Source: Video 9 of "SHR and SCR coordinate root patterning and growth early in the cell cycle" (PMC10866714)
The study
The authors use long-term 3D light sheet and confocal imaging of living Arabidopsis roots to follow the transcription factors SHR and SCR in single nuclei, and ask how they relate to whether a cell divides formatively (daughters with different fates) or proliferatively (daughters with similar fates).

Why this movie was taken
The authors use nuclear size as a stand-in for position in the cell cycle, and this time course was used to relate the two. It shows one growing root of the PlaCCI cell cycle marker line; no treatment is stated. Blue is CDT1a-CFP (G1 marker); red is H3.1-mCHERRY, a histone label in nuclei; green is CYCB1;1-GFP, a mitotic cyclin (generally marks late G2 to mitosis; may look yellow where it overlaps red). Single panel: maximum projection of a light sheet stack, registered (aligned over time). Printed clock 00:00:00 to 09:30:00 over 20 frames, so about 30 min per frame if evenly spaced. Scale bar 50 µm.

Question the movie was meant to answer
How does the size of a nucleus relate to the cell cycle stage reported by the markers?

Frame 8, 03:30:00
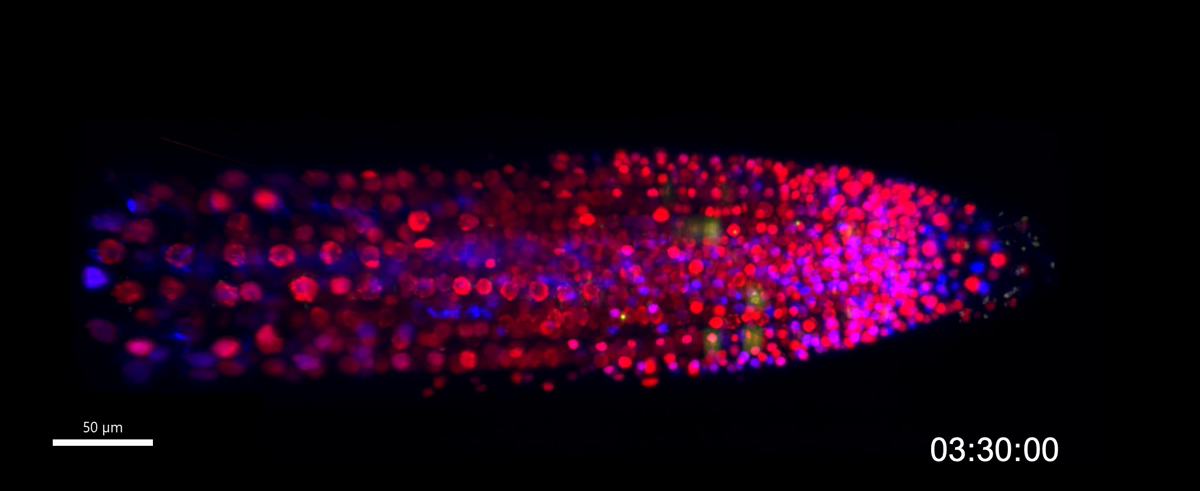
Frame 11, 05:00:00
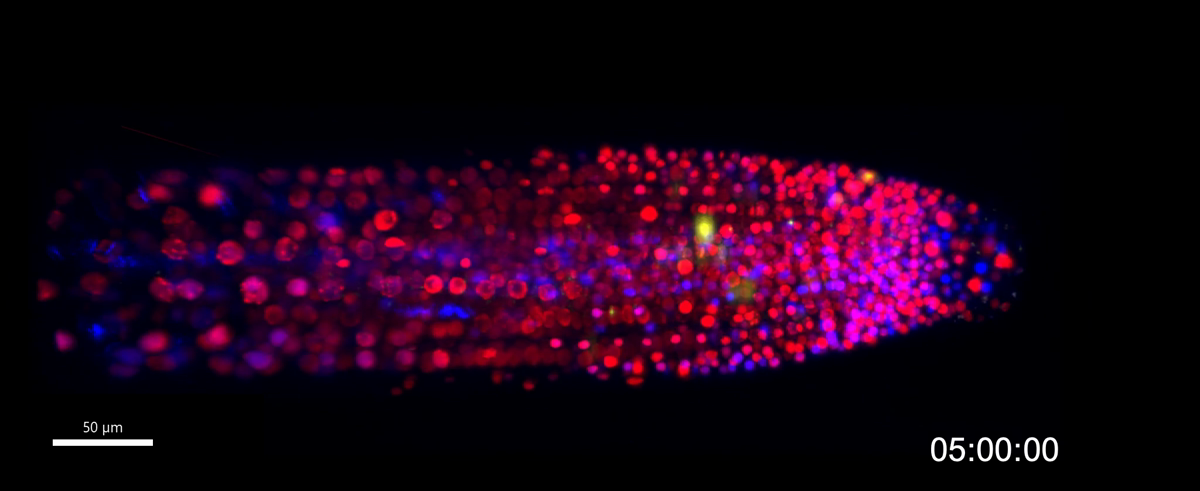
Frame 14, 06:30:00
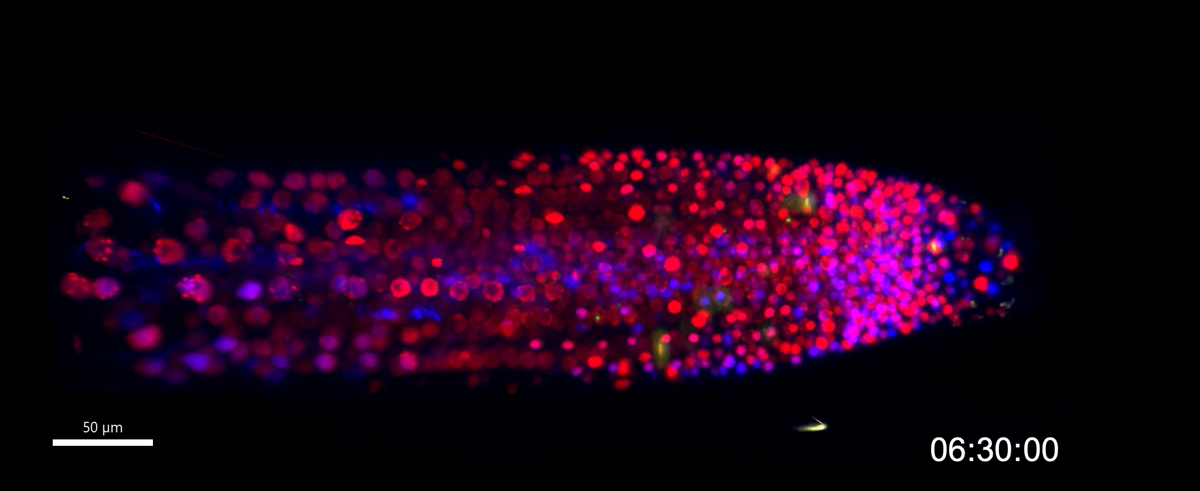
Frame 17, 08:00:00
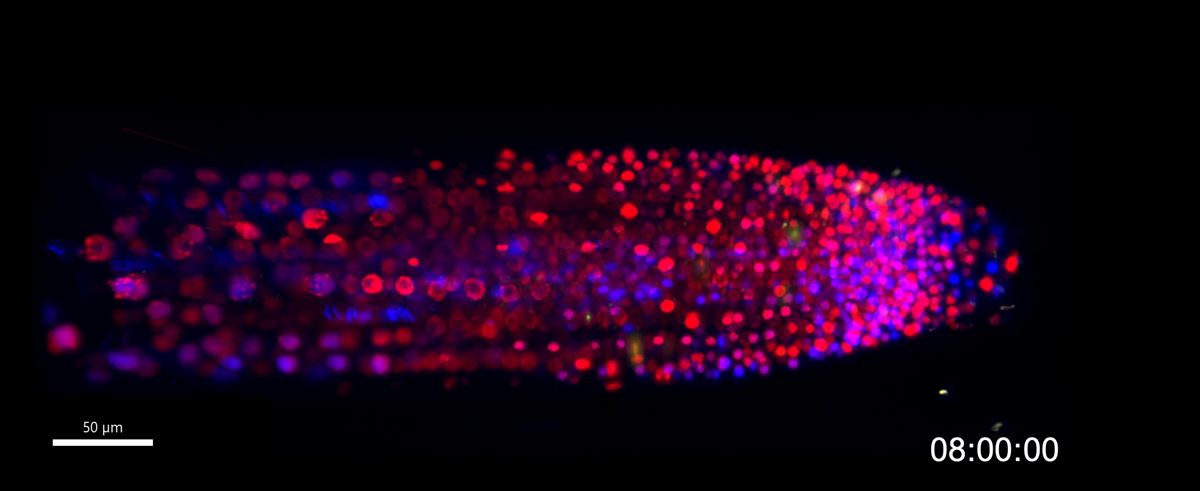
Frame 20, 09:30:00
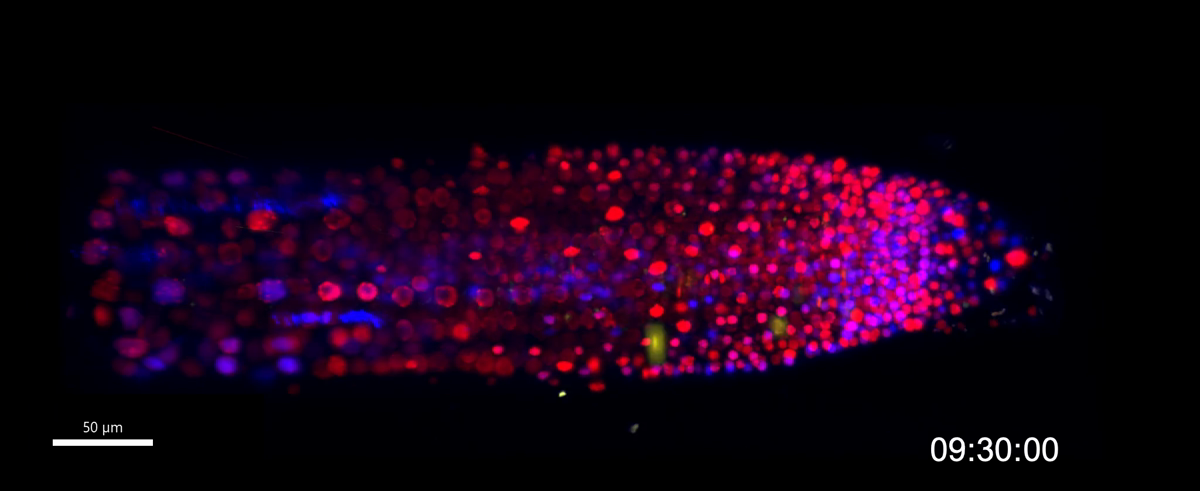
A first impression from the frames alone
Diffuse H3.1 is weak while H3.1 spots persist in nuclei rich in CDT1a. Seen: from about 05:30 a central-row nucleus combines CDT1a interior signal with strong peripheral H3.1 spots; another nucleus is CDT1a-rich by 08:00-09:30 with small remaining spots. The earlier CDT1a-rich nucleus (frames 4-7) also shows faint spots. Known: H3.1 is enriched in heterochromatin, and H3.1 eviction is reported around the last cycle in roots. Inference: H3.1 may be removed first from euchromatin and kept at chromocentres during a long G1-like phase, so spot-to-diffuse contrast could report time since replication better than nuclear size. Overlapping nuclei could instead create the mixed pattern.

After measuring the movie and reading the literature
H3.1 spots only sometimes follow G1 marker
In older root nuclei, bright spots of the histone H3.1 can share an outline with the G1 marker CDT1a, but spot contrast rose with the marker in only 2 of 4 tracked nuclei, and two nuclei with little marker had spots at least as strong, so this flattened movie does not show that the two are linked.

The proposed mechanism cannot be tested directly: it needs z-stacks, nuclear volumes, H3.3 and a heterochromatin marker, and only one PlaCCI movie of one root exists here. What can be tested is whether spot-to-diffuse contrast follows CDT1a. The answer is split.

Spotted H3.1 nuclei are plainly present in the older region, and CDT1a fills or overlaps some of the same outlines. Of four tracked nuclei that gain CDT1a, the ratio rises in two and does not in two. N1, the nucleus noticed at 05:30, rises from 1.38 to 1.80, but its early red is near the display ceiling and its blue is a smaller lobe. Red is smoother inside that lobe in frames 8-12, as a second nucleus would give, yet the difference fades later, so overlap is likely but unproven.

N2 is the main evidence against my reading. Its red and blue outlines match well, and on the frames with valid masks its ratio rises with CDT1a (rho 0.86). I had missed this by including failed masks. However, the change is small, 1.30 to 1.41 with a peak of 1.53; spots fall almost as much as diffuse H3.1, and the ratio also follows nuclear area and time. Growth dilution is therefore sufficient in principle.

N3 was spotted before CDT1a rose; its ratio went from 1.94 to 1.56. N4 gained fourfold CDT1a without a rise, though a neighbour overlaps it for part of the time. Neither negative trend is significant, and the measure would respond only modestly to a 30% diffuse loss.

Two of two tracked nuclei with little CDT1a were strongly spotted, and their diffuse H3.1 declined too. Across 467 repeated detections in the sharp rows there was no overall CDT1a-contrast relation, with 9 of 20 frames positive in each row. Contrary details are that contrast was slightly higher at intermediate CDT1a and spot amplitude rose with CDT1a; diffuse red rose as well, opposite to the reader's general rule.

The source paper uses H3.1 as a mask and plots CDT1a and nuclear size; I found no spot analysis. The nearest opened paper, PMC7600056, reports H3.1 eviction near cell-cycle exit and at the end of endocycles, and PMC3342937 reports H3.3 depletion from heterochromatin. What remains new is a small description, not a mechanism. I favour ordinary chromatin spots whose contrast drifts with growth, age and imaging (about 70%), and leave euchromatin-first loss at about 12%.

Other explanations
1. Euchromatin-first loss of H3.1 during a G1-like phase (reader's idea), about 0.12. For: N1 and N2, 2 of 4. Against: N3 and N4, 2 of 4; in N2 spots fall nearly as much as diffuse (-33% against -38%); diffuse red correlates positively with CDT1a across detections.

2. Growth dilutes diffuse H3.1 while point-like spots keep their peak, about 0.4 as the main cause in N1 and N2. For: ratio follows red area in both (rho 0.83 each); area 517->665 px in N1 and 230->351 px in N2; if volume scales as area^1.5, dilution of 1.46- and 1.9-fold against diffuse falls of 1.46- and 1.6-fold (inference). Enlargement can also resolve spots that were blurred together. Against: N3 and N4 show no area relation (0.09, 0.11), and masks may include neighbours.

3. Overlap in projection, likely (about 0.7) for N1 and visible in N4, not for N2. For: blue lobe smaller than red. Against: from frame 13 red texture is similar inside and outside the N1 lobe.

4. Bleaching: median diffuse 79->63 by frame 19; contributes to falls, but cannot alone change a background-corrected ratio.

5. Depth and focus: contribute; lower-edge contrast 0.06-0.09 against 0.11-0.19. Negative rho (-0.45) there is not used as evidence.

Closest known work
PMC7600056 (opened by passages) is nearest. It summarizes Otero et al. 2016: H3.1 is evicted in the last cell cycle of cells leaving the root meristem and at the end of the endocycle programme in hypocotyls; in root it is replaced by H3.3. Same: H3.1 loss near exit. Different: no spot/diffuse ratio or CDT1a timing in passages read.

PMC3342937 (opened by passages): H3.3 is depleted from heterochromatin and enriched at active genes, H3.1 more uniform. Compatible with preferential replacement outside heterochromatin, but not single-nucleus tracking.

PMC8513163 (opened by passages): PlaCCI phases and H3.1/H3.3 balance; no spot readout found.
PMC12362249 (opened by passages) and PMC13172465 (opened by passages): no relevant H3.1 or PlaCCI passage.
PMC12134209 (abstract only): H3.1 enriched at mouse chromocentres.

Otero 2016 and the original PlaCCI paper were not found by search. Left as new: only a description of spots coexisting with CDT1a in a few live nuclei, and an unresolved 2-of-4 trend.

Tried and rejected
My earlier conclusion that N2 shows no relation was wrong: frames 8, 17 and 18 had failed or uncertain masks, and removing them gave rho 0.86. N3 frame 10 (ratio 3.07) was dropped because of a bright neighbour; with it the N3 rho was -0.57, p 0.066, so dropping it weakens my case. Partial correlations given time (-0.51, 0.41, -0.48, -0.21) rest on 8-12 frames and are not decisive. The pooled lower-edge relation was set aside because of focus. Bleaching alone was rejected for ratios. Overlap was rejected as a full explanation because N2 is cleanly matched.

